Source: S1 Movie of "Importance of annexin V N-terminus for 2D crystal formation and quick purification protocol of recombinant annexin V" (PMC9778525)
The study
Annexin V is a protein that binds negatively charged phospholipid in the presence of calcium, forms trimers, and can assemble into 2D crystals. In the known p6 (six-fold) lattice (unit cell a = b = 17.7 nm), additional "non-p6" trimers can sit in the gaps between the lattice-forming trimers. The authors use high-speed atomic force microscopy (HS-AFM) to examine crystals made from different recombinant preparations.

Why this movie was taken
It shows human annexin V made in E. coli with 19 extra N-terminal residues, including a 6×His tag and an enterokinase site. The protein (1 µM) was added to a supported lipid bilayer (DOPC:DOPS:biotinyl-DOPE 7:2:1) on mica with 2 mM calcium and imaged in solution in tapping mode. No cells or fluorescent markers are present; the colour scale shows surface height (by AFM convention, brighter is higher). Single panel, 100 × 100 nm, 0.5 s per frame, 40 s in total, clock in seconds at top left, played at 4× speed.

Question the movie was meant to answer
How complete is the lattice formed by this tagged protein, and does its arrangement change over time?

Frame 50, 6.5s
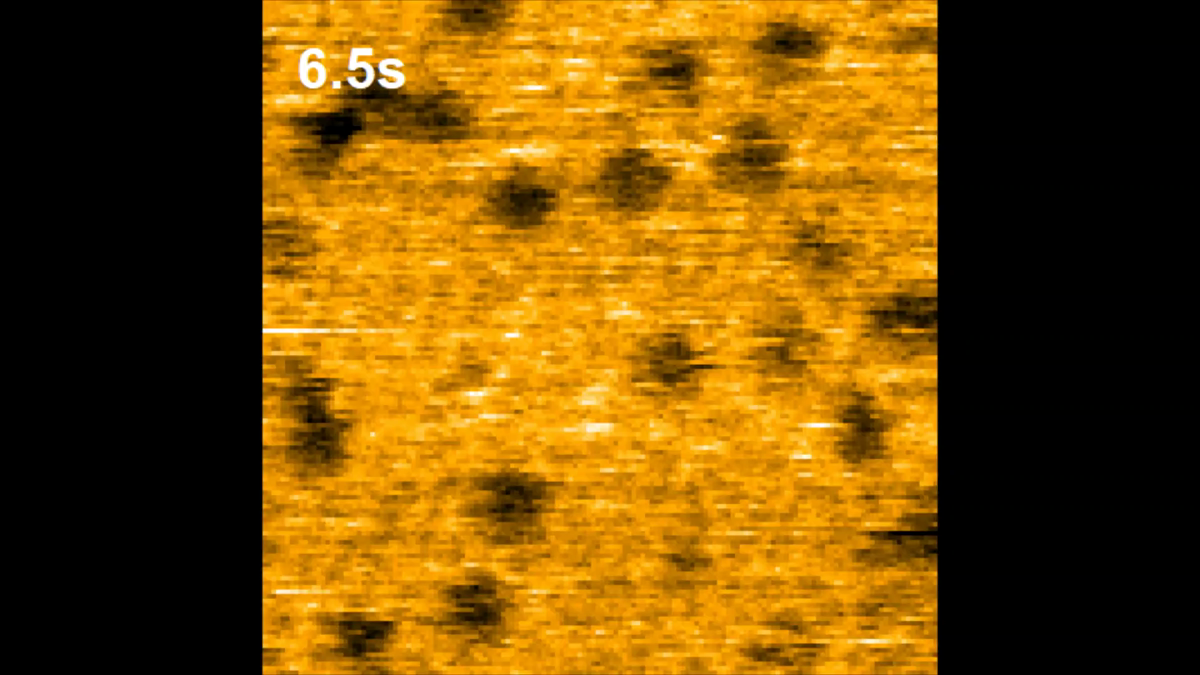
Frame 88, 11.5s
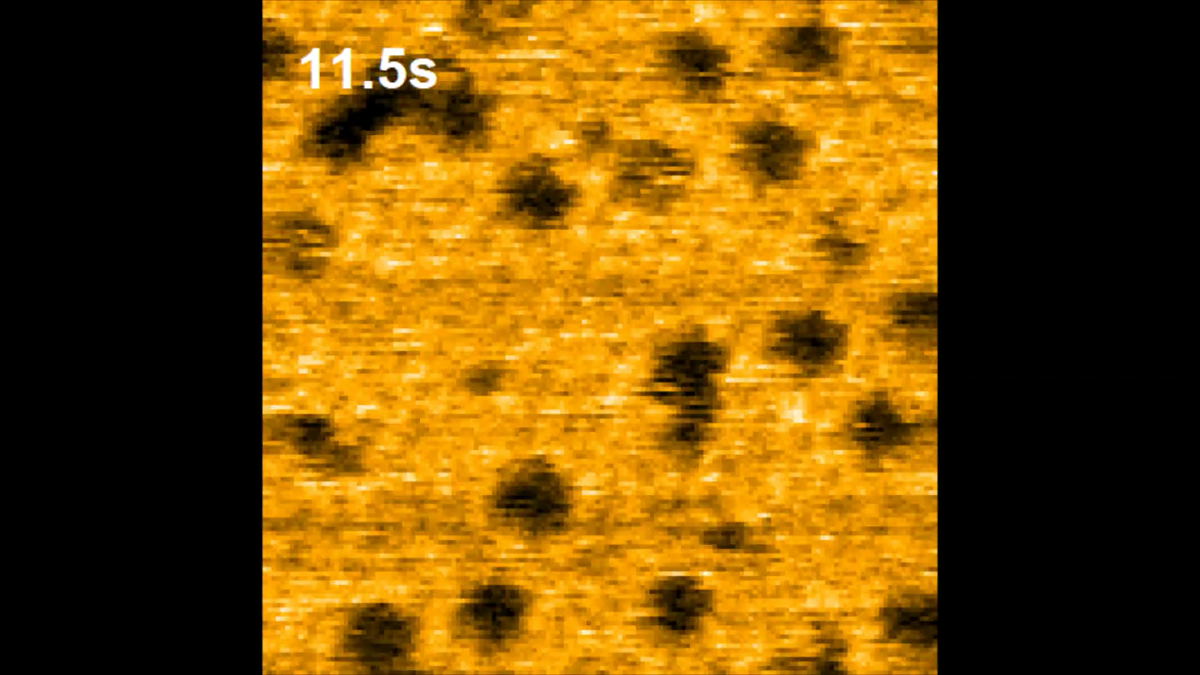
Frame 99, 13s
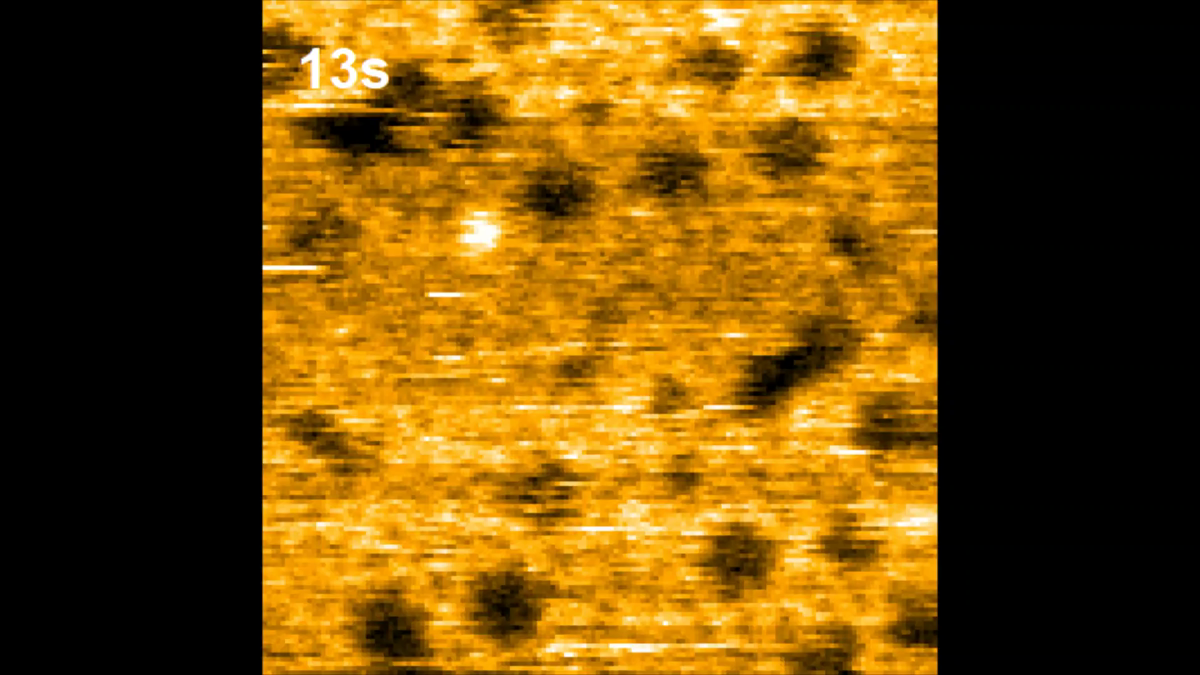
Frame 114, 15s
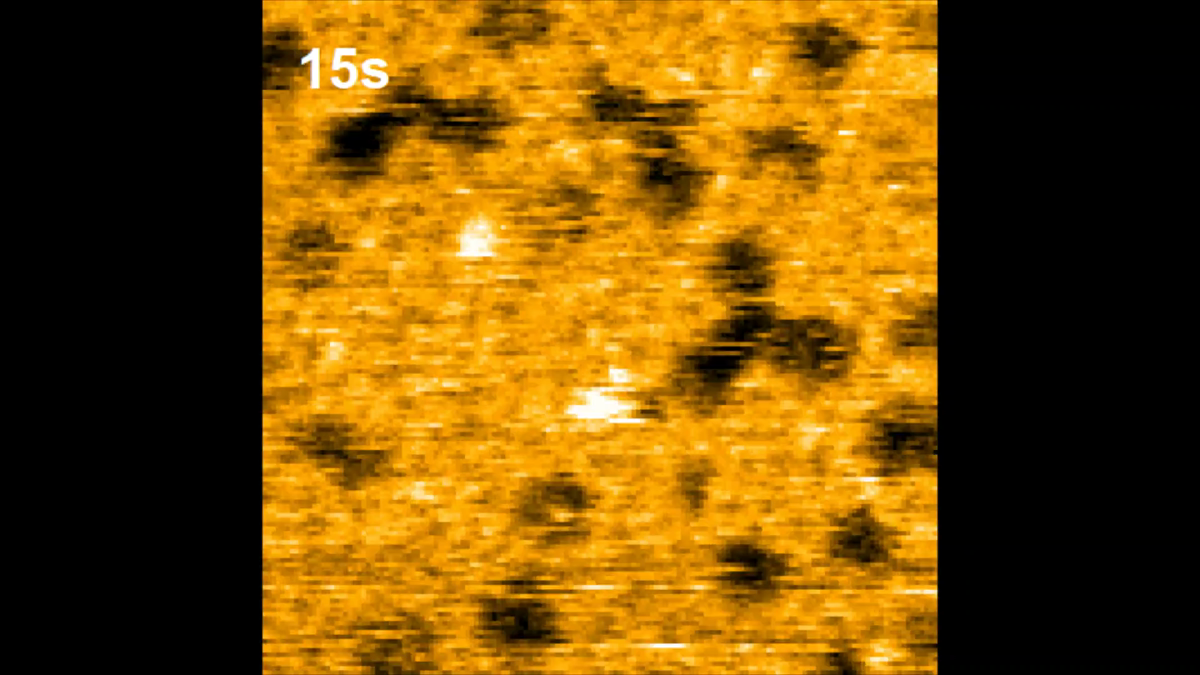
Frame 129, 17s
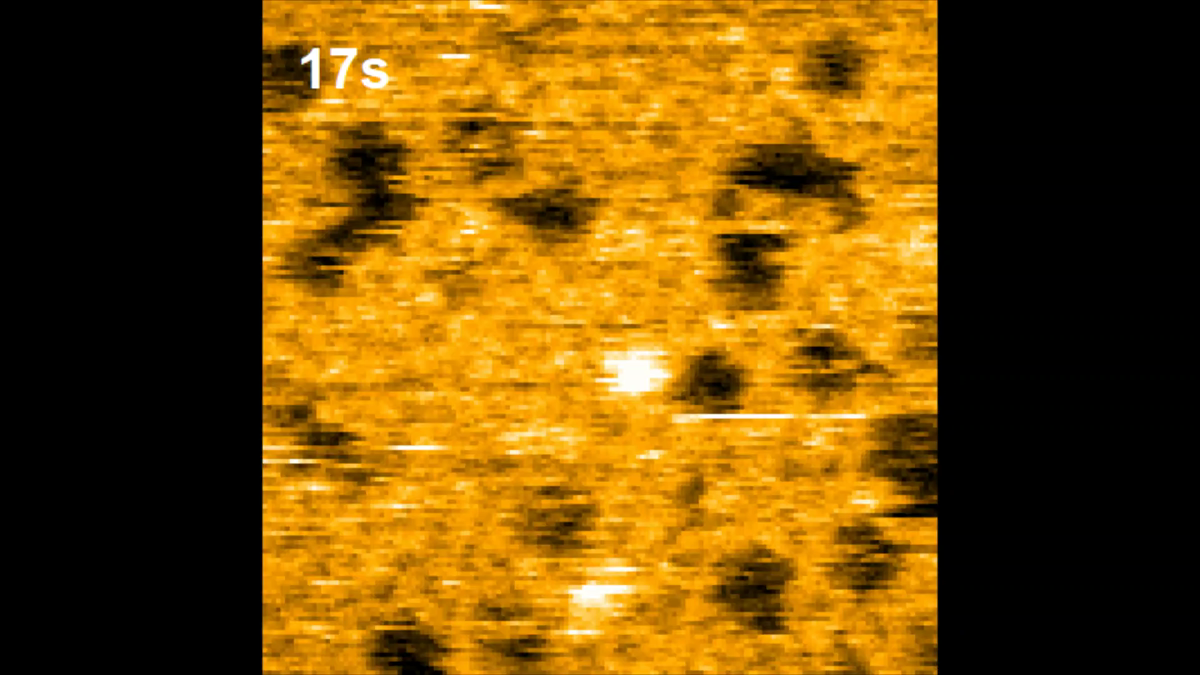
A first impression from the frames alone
A lattice trimer appears to step into an empty six-fold site and step back. Seen: a round pit open at 9-10s is filled at 11-11.5s, while a new pit lies about 9-10 nm away. By 12.5s the new pit has closed and the original has reopened at the same lattice position. Known geometry: 17.7/√3 = 10.2 nm separates a six-fold site from a bordering lattice trimer. Inference: the two positions exchanged one trimer and exchanged it back, so an empty non-p6 site can act as a parking place for a framework trimer. Framework and non-p6 trimers would then be interchangeable states. A similar reversal occurs right of centre around 27-28.5s. Two coincident pairs of unbinding and rebinding remain possible.

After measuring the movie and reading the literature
Protein gap moves one site, then returns
In a flickering sheet of tagged annexin V, one gap moved 10 nm from a six-fold site to a framework position for two frames and moved back, but this is one clean case in one movie, and stepping by a single protein trimer could not be told apart from independent loss and refilling.

The deciding experiments (faster imaging, lower force, free protein removed) could not be run, and the untagged movie has too few gaps to help. What follows rests on one movie.

Annexin V trimers build an open hexagonal framework whose six-fold holes can each hold an extra trimer. With the tagged protein many holes are empty, and framework trimers are sometimes lost. The first reader saw one gap move from a hole to a bordering framework position and back, and proposed that one trimer stepped into the hole and returned.

The observation is correct, once. Each image was registered to the visible lattice and every site scored. The hole is empty from 8.5 to 10.5 s, filled at 11.0 and 11.5 s, and empty from 12.0 s. The framework position 10.1 nm away does the opposite in the same frames, while the other five framework positions around the hole stay present. Neighbouring pits stay still, so this is not drift. The second example, near 27.5 s, is not clean.

Whether a trimer stepped across is not settled. If stepping were the usual way framework trimers leave, an empty neighbouring hole should fill as the vacancy forms. It does in 13 of 66 eligible onsets, with 12.4 expected; swaps planted at 20% of onsets would be found in 97% of runs, at 10% in 63%. In 3 of 53 onsets every neighbouring hole was already filled. Around framework changes, holes flip in the opposite sense in 39 of 200 chances and the same sense in 39 of 202, although this comparison has low power. Together these fit local agitation better than regular swapping.

Some measurements lean the other way. Framework loss rises from 0.8 to 4.7% per frame as neighbouring holes empty, which either hopping or a loosened lattice predicts. Total opposite changes exceed the time-shifted control. Exact round trips of at least two frames exceed it too, 3 against 0.29, falling to 1 against 0.16 or 0.04 at stricter thresholds; that cut was chosen after the event, and only the flagged case is clean. Holes also empty more often as framework vacancies heal (24 of 63 against 6.6 expected), but nearly as often as vacancies form.

So rare stepping remains possible, and interchangeability of the two trimer classes is not shown. The source paper already reports mobile non-p6 trimers and an incomplete framework; related work describes trimer exchange at lattice borders and rotation within the hole. I found no report of framework-to-hole stepping, but the most relevant cited study was not read.

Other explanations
(a) One trimer steps framework->non-p6->framework: about 38% for this event. For: 10.1 nm geometry, same-frame onset and same-frame reversal, five other neighbours unchanged, plus points a-c above. Against: no onset excess, 13 of 66 against 12.4. Among two-frame-or-longer round trips before 31.5 s there are 2 in 240 adjacent pairs and 2 in 595 distant pairs; stricter 1 and 1; strictest 1 and 0, too few to show adjacency.
(b) One-way repair, a non-p6 trimer dropping into a framework vacancy: non-p6 openings at vacancy closing in 24 of 63 events, 6.6 expected from local rates. Against: compared with vacancies that persist it is 26/92 against 3/36, p=0.018, then 0.09 and 0.17 at stricter thresholds; openings are about as common at vacancy ONSET, 21/86. A lead, about 25% as a contributing process, not shown.
(c) Drift, registration or scan artefact: under 5% for this event; neighbouring pits and lattice stay fixed.
(d) Tip disturbance: not separable. No dominant flip direction; holes above and below the framework site behave alike, 11/43 and 15/49. Tapping used 80-90% set-point.

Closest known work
Nearest: PMC9778525 (source; opened): same movie; reports non-p6 trimers changing position and an incomplete framework. Left as new: one site-registered case of opposite, reversed occupancy at a framework/six-fold pair, mechanism unproven.
PMC6957514 (opened, passages): annexin V association and dissociation at the lattice BORDER by HS-AFM; here interior sites.
PMC6255864 (opened, passages): the trimer in the six-fold site rotates between two orientations, lattice trimers immobile; the classes differ in apparent calcium/membrane affinity. No exchange in the passages read.
PMC13088367 (opened, passages): vacancies from missing central trimers, and trimer rotation; no hopping in the passages read.
Reference 14 of the source (calcium-dependent loss of non-p6 trimers) was not found by the searches and not read, so absence from print is not established. Searches: checks.

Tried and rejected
Drift or jitter as the cause: rejected.
The 27-28.5 s reversal as support: rejected, not clean.
Raw opposite-flip excess as proof of swapping: not accepted, since same-sense flips are raised equally (39/202) and even distant pairs show more opposite (71/522) than same-sense (38/468) flips, so the count carries a bias unrelated to hopping.
Opposite-versus-same test as proof AGAINST hopping: not accepted either, low power.
Closing-time excess as proof of repair: weakened by the stay-vacant and onset comparisons.
Pit blur onto neighbours: filled non-p6 height 2.5 beside a vacancy, 1.5 otherwise.
All round trips including one-frame ones: 5 in 240 adjacent against 15 in 595 distant pairs, 3.6 expected by time shift; no enrichment. Of the three loose-threshold trips of two or more frames, two are in noisy frames or near the bright body.
Many scored vacancies last one frame, and some may be scan noise. Frames after about 31 s were excluded from the main tests because tracking degrades.

